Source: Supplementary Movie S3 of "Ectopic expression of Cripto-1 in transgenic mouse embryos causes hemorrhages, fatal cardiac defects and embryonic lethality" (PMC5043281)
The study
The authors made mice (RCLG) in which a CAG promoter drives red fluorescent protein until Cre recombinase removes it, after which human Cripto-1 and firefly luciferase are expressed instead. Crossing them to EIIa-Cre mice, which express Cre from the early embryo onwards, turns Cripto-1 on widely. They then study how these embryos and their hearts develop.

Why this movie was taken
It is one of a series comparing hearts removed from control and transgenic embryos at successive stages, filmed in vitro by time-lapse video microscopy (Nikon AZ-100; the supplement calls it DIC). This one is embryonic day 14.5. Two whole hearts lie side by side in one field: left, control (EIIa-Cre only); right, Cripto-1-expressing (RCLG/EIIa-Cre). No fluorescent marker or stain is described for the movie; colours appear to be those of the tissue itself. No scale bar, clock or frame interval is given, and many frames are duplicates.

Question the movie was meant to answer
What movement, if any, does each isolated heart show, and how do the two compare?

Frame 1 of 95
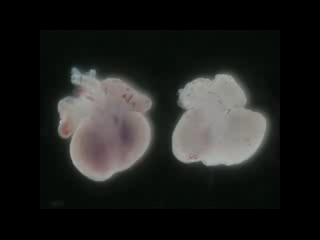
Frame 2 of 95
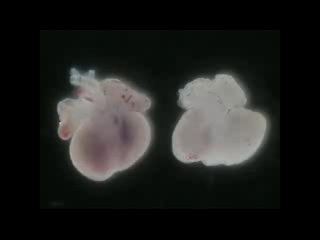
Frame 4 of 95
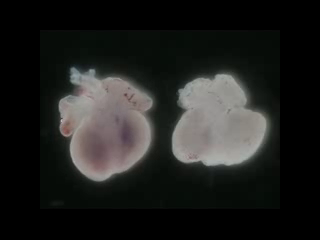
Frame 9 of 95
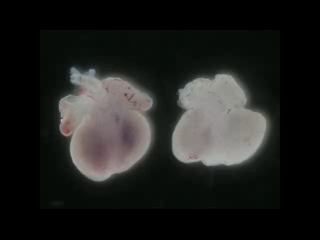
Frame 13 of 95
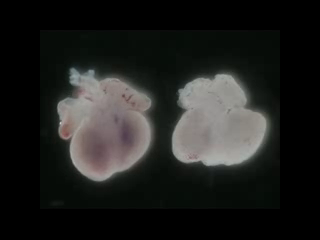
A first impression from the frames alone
Six control contractions have no visible atrial or ventricular counterpart in the Cripto-1 heart. Seen: the control base drops toward a nearly fixed apex and recoils six times (near frames 1-3, 11-13, 23, 33-35, 51-53, 63), while the Cripto-1 heart in the same field keeps its outline and surface blood spots in place. Its stillness also excludes camera or dish motion as the source of the control movement. Known: an excised embryonic heart beats myogenically, so complete stillness means a failure of pacemaking, conduction, excitation-contraction coupling or sarcomeres, or loss of viability. Inference: widespread Cripto-1 may block or reverse functional differentiation of cardiac muscle. One heart per genotype and an unknown frame interval leave genotype and cause unproven.

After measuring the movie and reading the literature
Control heart beats six times; Cripto-1 heart still
A normal mouse embryo heart in a dish contracts six times while its Cripto-1-making neighbour shows no detectable beat, as the authors already report; but two of six normal hearts also fall silent before their films end, so stillness in the dish does not prove that the heart never beat in the embryo.

At embryonic day 14.5 the control heart contracts in the dish and the Cripto-1 heart beside it does not. The control shows six contraction episodes, near frames 1, 13, 23, 35, 51 and 63. In each, the base drops toward the apex: one auricle moves 1.8-3.0 pixels, the apex 0.2-0.4. Mutant regions move less than 0.05 pixel over the first 50 frames. The mutant's two larger jumps change most of its pixels at once and do not recoil, as video key-frames would.

The contrast holds in 6 of 6 pairs examined, including one from a second Cre line; S6 was not opened. Artificial shortening of 0.5 pixel was detected above background in all six movies, but 0.25 pixel was not in five. A beat smaller than about a sixth to a quarter of the S3 control stroke could therefore be missed, and compression may have erased faint motion. In S7 small mutant fluctuations do recoil, but the same ripple runs through empty background.

This is the paper's own result. It reports lack of heartbeat, not observed at E12.5 and barely detectable from E13.5 to E16.5, and Figure 7 repeats it. It links this to cardiomyocytes without striated myofibrils and to reduced cardiac regulators. The reader's idea of failed muscle differentiation is thus also the authors'.

What the first reader missed lies after frame 67: the control beats no more in the remaining 28 or so frames, while slow drift shows the film is not frozen. The E12.5 control also stops, at about frame 82 of 147. That is 2 of 6 controls; the other four beat on. The S3 silence may be only a pause, since the S4 control has gaps of 25-30 frames.

Stillness in a dish is therefore weak evidence for absence of a heartbeat in life. Embryo survival is the stronger objection: mutants look normal at E12.5-E13.5, with blood-filled skin capillaries, and a few are viable to E17.5, whereas mouse embryos are known to need a circulation well before then. I infer poor contractility tipped into arrest by removal (about 55%). Dead hearts or unequal delay (23%), true absence in life (12%) and undetected beating (9%) remain.

Seen: six control contractions, then quiet; no mutant beat above the detection limit. Untested: cause, pacemaking, conduction, calcium handling, behaviour in utero, and any heart beyond the one filmed per stage. The observation is sound but already published, so it scores low.

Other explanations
1. True absence of beating in the embryo, the paper's reading (about 12%). For: 6 of 6 still; myofibril defect. Against: survival and blood-filled capillaries. No in utero test exists here.
2. Filmed mutant hearts dead, or longer out of the body than controls (about 23%). For: 51% of E14.5-E17.5 mutants resorbed; S3 mutant heart pale; handling not described. Against: still at E12.5-E13.5 too (S1, S2), before abnormal embryos are reported, and in a second Cre line (S7).
3. Beat below detection or removed by compression (about 9%). For: most mutant pixels unchanged between most WMV frames; the paper says 'barely detectable' at E13.5-E16.5; isolated single-block steps of 0.2-0.46 px occur in S1, S2, S4, S5, and S7 steps of 0.4-0.5 px do often recoil (0.64-0.95). Against: the isolated WMV steps involve one block and 0-3% of pixels and mostly do not recoil; the S7 ripple matches empty background (r=0.93) and is not locked to the control's beat, though a beat at another rhythm under 0.5 px is not excluded.
4. Pasted still or field motion: about 1%. One field, no reason to suspect it, not formally excluded.

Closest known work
PMC5043281 (opened): the same finding from the same movie. What is left as new is small: a motion measurement with a detection limit, and the note that 2 of 6 controls fall silent. PMC10419258 (opened at passages): Cripto falls as cultured P19 cells become cardiomyocytes, and cites the source paper; no embryo or explanted heart. PMC5059139 (opened at passages): calcium handling at the first mouse heartbeat and conflicting NCX1 knockout reports; no Cripto. NCX1- and SRF-deficient embryos without heartbeat are cited by the source paper; those papers were not opened.

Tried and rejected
Camera or dish motion: rejected, mutant regions move under 0.05 px while the control moves 3 px. Mutant jumps at frames 54 and 92 as twitches: rejected, global and without recoil. Mutant beat locked to the control's: no support in 6 of 6. S7 ripple as a weak beat: not supported, same 2.9-frame period in background. S3 tail as frozen frames: rejected. My earlier 0.25 px detection limit: withdrawn after the six-movie test. Automatic peak counts in S4-S5 split single beats, so no rates are claimed.

